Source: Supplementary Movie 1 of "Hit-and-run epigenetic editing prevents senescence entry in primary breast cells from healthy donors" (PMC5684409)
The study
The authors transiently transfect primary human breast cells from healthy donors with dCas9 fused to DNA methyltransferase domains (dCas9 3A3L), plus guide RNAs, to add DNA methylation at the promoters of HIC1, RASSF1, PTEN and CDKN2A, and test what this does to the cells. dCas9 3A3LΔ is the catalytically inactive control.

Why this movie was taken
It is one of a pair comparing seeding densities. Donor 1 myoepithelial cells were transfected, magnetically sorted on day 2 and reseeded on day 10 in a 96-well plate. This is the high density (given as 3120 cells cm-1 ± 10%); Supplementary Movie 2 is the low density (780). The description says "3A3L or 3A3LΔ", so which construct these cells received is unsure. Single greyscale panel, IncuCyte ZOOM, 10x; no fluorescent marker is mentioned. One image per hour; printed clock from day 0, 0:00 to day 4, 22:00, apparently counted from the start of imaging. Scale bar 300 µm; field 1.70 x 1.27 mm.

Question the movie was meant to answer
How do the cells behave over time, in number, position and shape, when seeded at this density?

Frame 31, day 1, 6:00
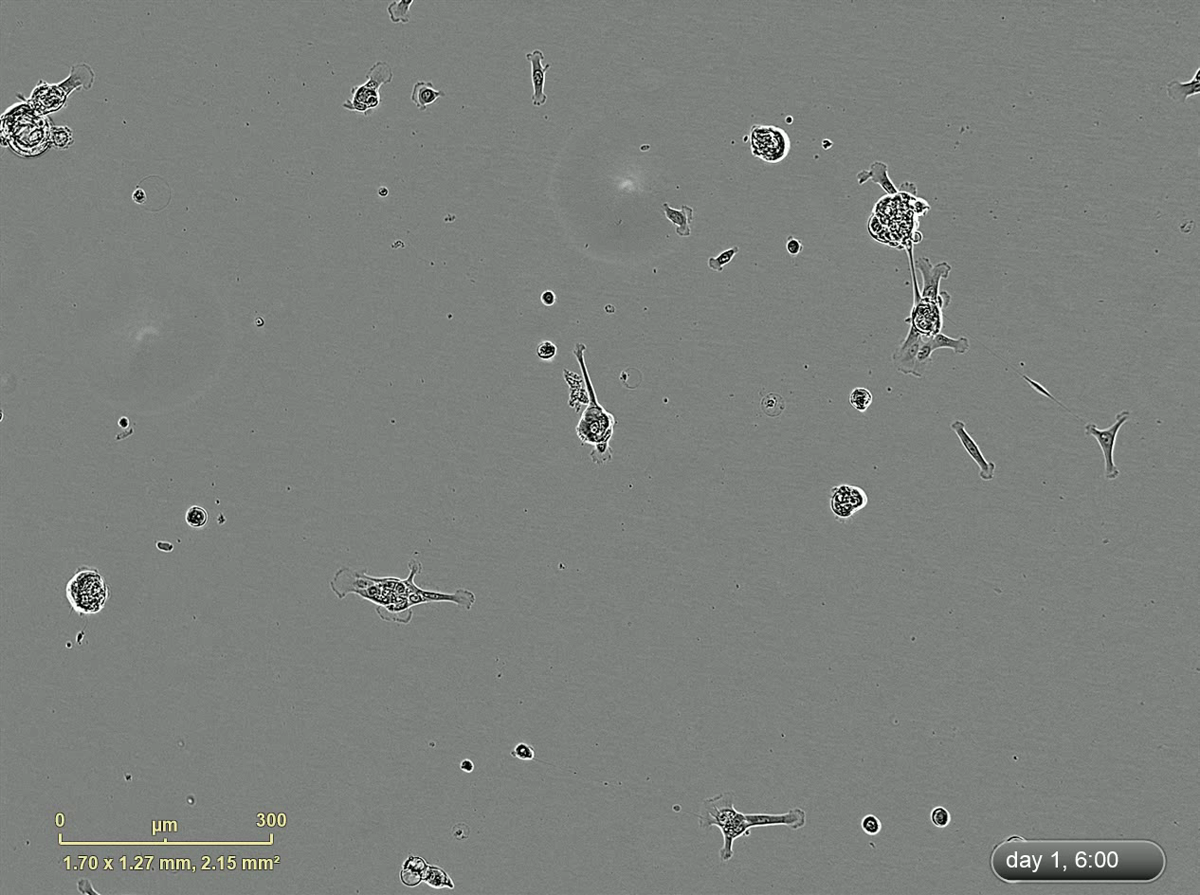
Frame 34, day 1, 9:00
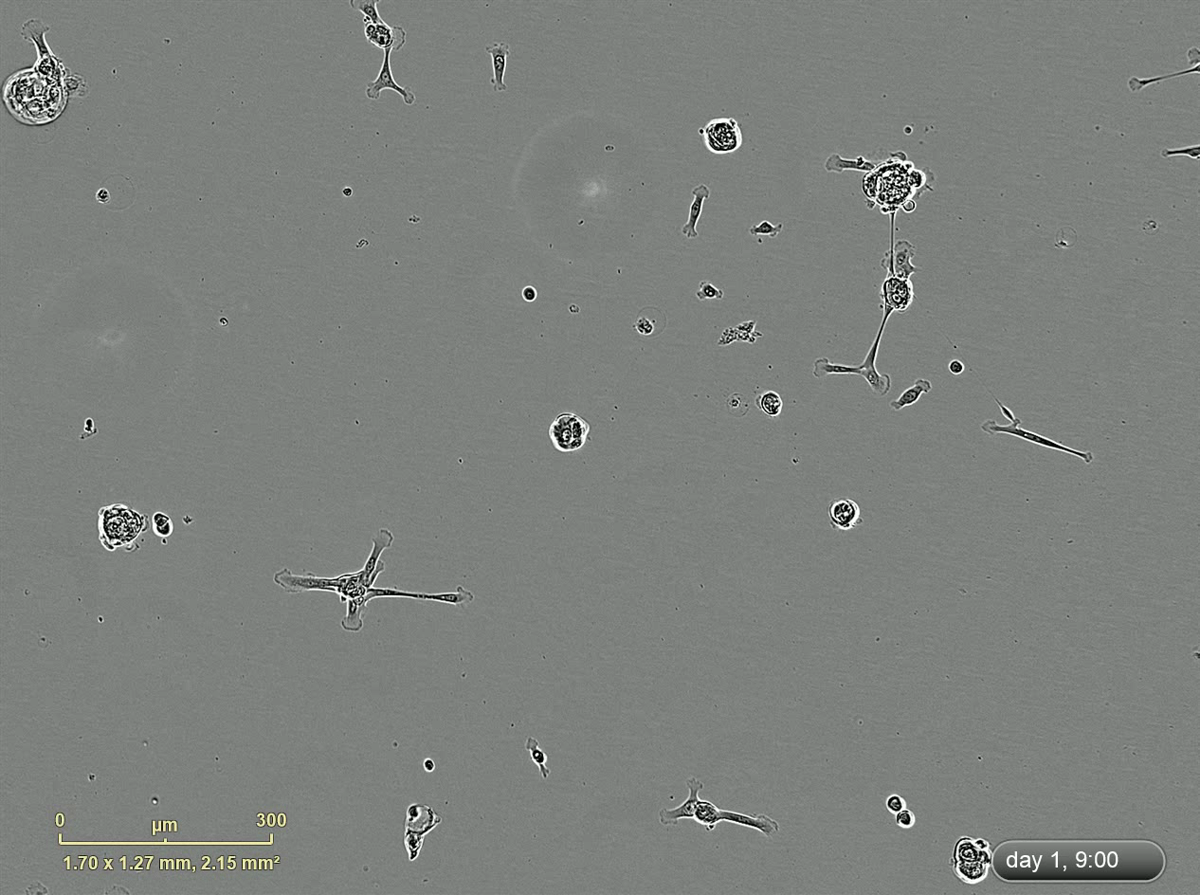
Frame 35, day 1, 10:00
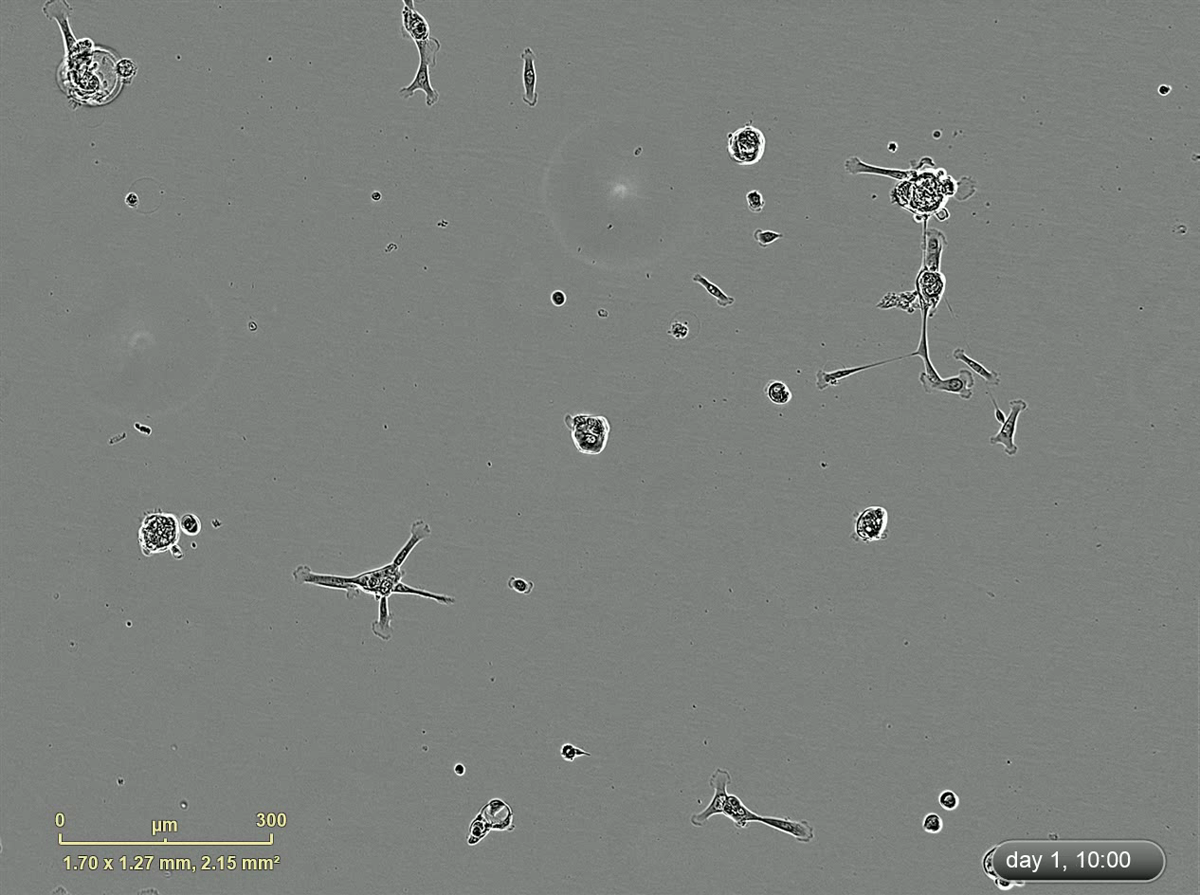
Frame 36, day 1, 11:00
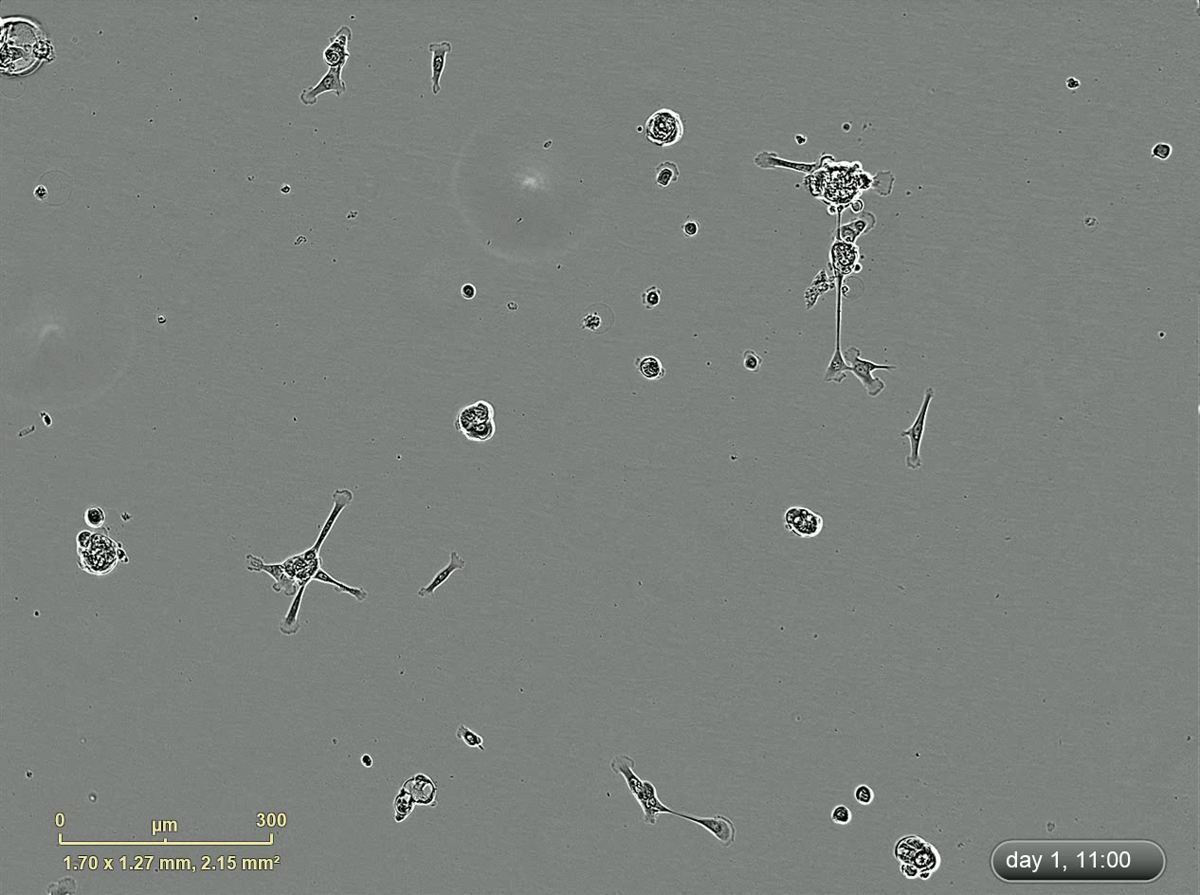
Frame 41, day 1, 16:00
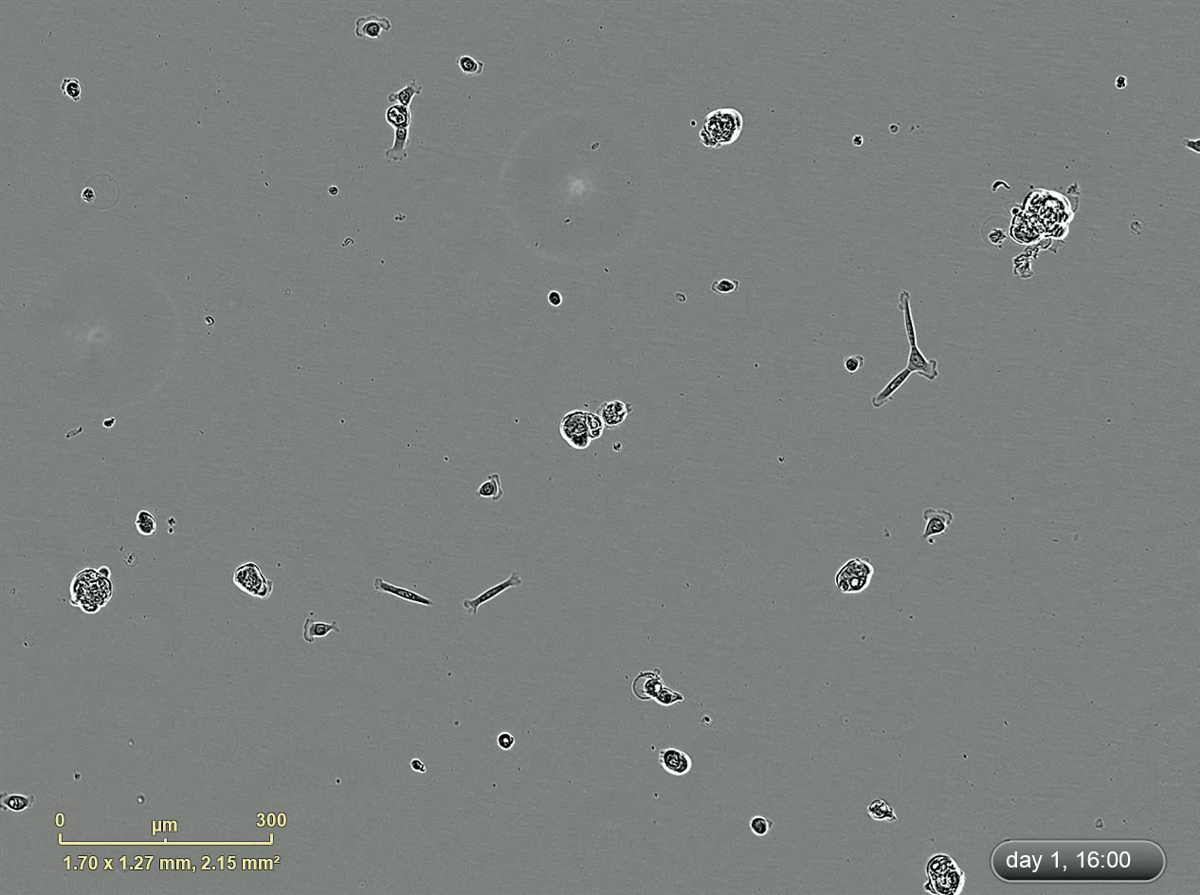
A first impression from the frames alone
Shed or isolated spindles stay spread for hours after islands have rounded, so loss of substrate grip tracks cohesion within one well. Seen: on day 1 most multicellular islands become compact, round bodies. Meanwhile several single cells, some of them probably former island arms, stay elongated and keep re-extending until about day 2, 10:00. They round up later. Inference: spindles share medium, plastic and transfection history with the islands, so uniform toxicity or bad coating does not simply explain why islands let go first. Junctional tension outcompeting integrin adhesion (active dewetting, known from epithelial monolayers) would explain it. This internal contrast helps interpret the low-density movie, where the earlier summary reports that cells stay spread. Caution: some single cells round and apparently die on day 0, and escapers may be a selected, strongly adherent subset.

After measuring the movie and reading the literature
Some loose cells outlast clumps; most do not
In one crowded well a few spindle-shaped cells, some apparently pulled free of shrinking cell islands, stay stretched after the islands have balled up (one for about 20 hours), but on the first day most lone cells were already compact while 13 of 14 clusters were still flat, so the movie does not show that being joined to neighbours is what makes cells let go.

Two limits come first. The decisive comparison, never-joined cells against islands, could not be settled: of 19 eligible tracks three showed lasting rounding and none was clean. And the movie contains no measure of tension or adhesion, so mechanism is untested.

When these myoepithelial cells are seeded densely they spread, crawl together into islands, and over the next day the islands ball up. The first reader noticed lone spindles that stay stretched afterwards and proposed that cohesion pulls islands off the plate. The sight is real. One four-armed island appears to release three cells between frames 34 and 39; two stay spindles, one is compact at once, and the remnant is a ball by about frame 40. One spindle could be followed; it rounded for good at about day 2, 10:00-11:00, some 20 h after release.

The rule is not supported. At frame 14, 7 of 17 singles but 13 of 14 clusters were spread; at frame 20, 4 of 13 and 8 of 8. From frame 42 the order leans the other way (4 of 13 and 1 of 10 at frame 48), but no late frame is significant. In frames 13-31 lasting rounding was 6 of 23 single steps and 2 of 64 cluster steps; one of five threshold sets gave a small gap. Against my reading, frames 6-13 show no excess in singles and frames 31-43 are mixed. Spread singles joining islands also lower the single fraction.

Contact is not sufficient in the cells counted. One shed group of about three touching cells stays spread for hours beside balled islands. At low density, contacting groups rounded in 0 of 149 steps and singles in 1 of 169 for frames 13-31 (default scoring). So the larger contrast is between the two wells, and Supplementary Figure 6d puts both in the dCas9 3A3L row.

My reading, an inference at about 50%, is a well-wide decline in spreading or health in a mixed population: weak free cells first, clusters later, strong crawlers last. Contraction may shape the balls and break the arms. With one field and one well per density, medium, secreted factors, coating and position cannot be separated.

The paper reports clustering and failure to proliferate, with a paracrine speculation; a referee asked why dense cells die. Order of rounding is not discussed. The adhesion balance behind clustering is established. What is left is a weak description from one well: low interest.

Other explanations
1. Active dewetting as main cause of lost grip, about 15%; as a contributor to island shape, about 40%. For: arms stretch, thin and break as islands ball up; late order 1/10 clusters and 4/13 singles spread at frame 48 (p 0.34). Against: early order reversed; touching cells stay spread in one shed group; low-density groups do not ball up. No force, cadherin or integrin measurement.
2. Sorting alone, about 20%: strong crawlers pull out or spread cells are recruited into islands, so group differences reflect who is where. For: 2 of 3 released cells stay spindles, one does not; spread singles fall as islands form. Not separable from the best explanation here.
3. Scoring or tracking artefact, about 15%: debris and dead cells counted as round singles, unblinded scoring, identity swaps. Against: islands beside compact singles are visibly flat on day 0, and the same code finds little rounding in Movie 2.
4. Poor coating of this well: not excluded as contributor. Collagen is stated for culture and 6-well plates; passages read do not specify the 96-well plate. Cells did spread in the first hours.

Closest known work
Nearest opened: PMC3422298 (passages). MDCK aggregation through migration and contact lifetime; states the classical rule that clustering depends on cell-cell against cell-substrate adhesion (citing Ryan 2001, not opened). Same: motile cells cluster, adhesion balance. Differs: no comparison of rounding time for free and clustered cells, different cells and substrate. What is left as new is only a weak descriptive order of rounding in one well of primary myoepithelial cells.
PMC5340403 (passages): liver organoids, adhesion-cohesion balance; different cells and gels.
PMC9977464 (passages): ovarian collective and single-cell detachment; different question.
PMC11078555 (abstract only): two contractility modes, compact clusters and bipolar escapers, breast cancer spheroids.
PMC11378474 (abstract only): discusses monolayer wetting and de-wetting. No primary dewetting paper surfaced in my searches.

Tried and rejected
My earlier statement that the finder's refuting condition was met: withdrawn. The never-joined test gave 3 of 19 tracks with lasting rounding, none clean. Automatic late scoring of clusters: rejected, blebbing clumps score irregular; replaced by hand scoring. Single-frame transitions: inflated by flicker; replaced by two-frame persistence with five threshold sets and bootstraps. Lifetimes from crowded day-0 tracks: rejected, identity swaps. Time-to-rounding model with contact as covariate: not fitted, too few reliable cells.

